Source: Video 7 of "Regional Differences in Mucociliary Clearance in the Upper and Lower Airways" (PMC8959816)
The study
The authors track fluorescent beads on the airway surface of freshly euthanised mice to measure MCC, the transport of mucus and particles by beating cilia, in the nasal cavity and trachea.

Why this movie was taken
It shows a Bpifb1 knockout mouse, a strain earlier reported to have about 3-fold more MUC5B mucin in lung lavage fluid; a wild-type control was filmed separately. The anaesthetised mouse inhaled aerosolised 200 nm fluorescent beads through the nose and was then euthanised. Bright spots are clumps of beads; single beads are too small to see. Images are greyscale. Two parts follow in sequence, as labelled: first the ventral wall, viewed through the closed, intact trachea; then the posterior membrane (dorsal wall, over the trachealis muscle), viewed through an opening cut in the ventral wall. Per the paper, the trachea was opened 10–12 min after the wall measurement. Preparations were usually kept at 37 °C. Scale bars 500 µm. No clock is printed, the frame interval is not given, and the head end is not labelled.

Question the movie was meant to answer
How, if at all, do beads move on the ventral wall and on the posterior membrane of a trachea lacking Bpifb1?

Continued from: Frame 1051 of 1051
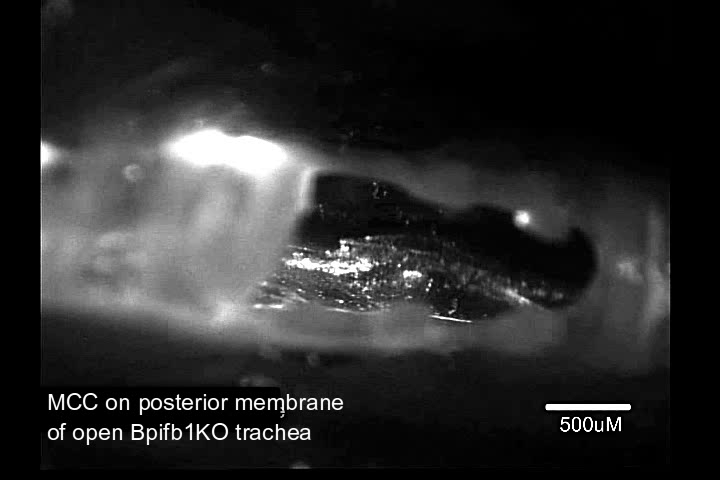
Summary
In a healthy trachea, ciliated cells beat in a thin watery layer and push mucus, with its trapped particles, toward the larynx. Here beads report mucus movement in a Bpifb1 knockout; cilia and mucus themselves are unresolved. No clock is printed, so times are frame numbers.

From frames 1 to about 670, the intact ventral wall held its large visible bead clumps in several inter-ring windows, to within about 5 µm of the cartilage. Fainter specks slowly faded or appeared in place, and one small clump shifted its bright centre about 35 µm early on and then almost stopped. Clinging mucus or weak ciliary drive would explain this.

From frame 676, after the trachea was opened, the posterior membrane carried bead-laden mucus as a slow, cohesive sheet roughly 500 µm wide. Movement is present from its first frames and continues to 1051. The central cluster advanced roughly 300 µm while the cut edge stayed fixed. The sheet moved slowest beside the uncut wall and about twice as fast near the far end of the opening. The branching streak became straighter, and new beads slid out from under the uncut wall and the lower cut margin. Ciliary drive on cohesive mucus is the likeliest cause.

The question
On the ventral wall, the large bead clumps show no net transport (compare frames 1, 331 and 643). On the posterior membrane, beads move together along the airway, away from the uncut ventral wall, at about 0.7–1.6 µm per frame (compare frames 676, 694, 826, 937 and 1051). Clearance therefore persists in at least part of this trachea without Bpifb1.

The wild-type control movie differs on the ventral wall: several bead masses there move along the airway, from about 20 to 125 µm in the first 110 frames. Its posterior membrane carries beads in two narrow streams, one slower (about 0.3–0.6 µm per frame) and one similar in pace to the knockout (about 1–1.8 µm per frame, if the frame rates match). The authors also remark on a wider bead area in the knockout, but did not test it rigorously. In another of their intact tracheas some ventral beads are also stationary while others stream, so stasis at some sites is not peculiar to the knockout.

Speed in real time cannot be given without a frame interval, and direction relative to the larynx is unknown. Unseen single beads may have moved ventrally. Cutting, drainage and elapsed time confound the wall comparison. One movie of each genotype cannot show that Bpifb1 loss causes the ventral stasis or the wider posterior sheet.

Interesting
1. The moving mucus deforms as it travels: speed roughly doubles along the opening, and the streak straightens (frames 676–1051). The wild-type's faster stream also speeds up along its path, so this is probably not due to Bpifb1 loss. The gradient is clear, the cause only moderately likely: cohesive mucus dragging on material behind it, stronger ciliary drive ahead, or surface tilt. No recoil is seen, unlike the elastic, tethered strands of cystic fibrosis pigs (PMC9060506). Test with MUC5B labelling, bead microrheology and a mucus-reducing agent such as TCEP.

2. The sheet has a soft border: on the dark side, specks beside it are dragged along at about half its speed, while specks about 200 µm away do not move (frames 676–1051). Mucus may be coupled sideways across a strip with little drive of its own, or ciliation or wetness may fall off gradually. The gradient is fairly certain, but whether the fixed specks lie on the membrane or side wall is not. Test by high-speed ciliary imaging across the width, then acetylated-tubulin staining.

3. Ventral clumps appear mostly in inter-ring windows (frames 1–670). Mucus may lodge there because the surface dips or local secretion or ciliation differs. Confidence is low, because cartilage may hide beads. Test by imaging the opened ventral wall from the lumen and mapping beads, secretory cells and cilia against the rings in both genotypes.

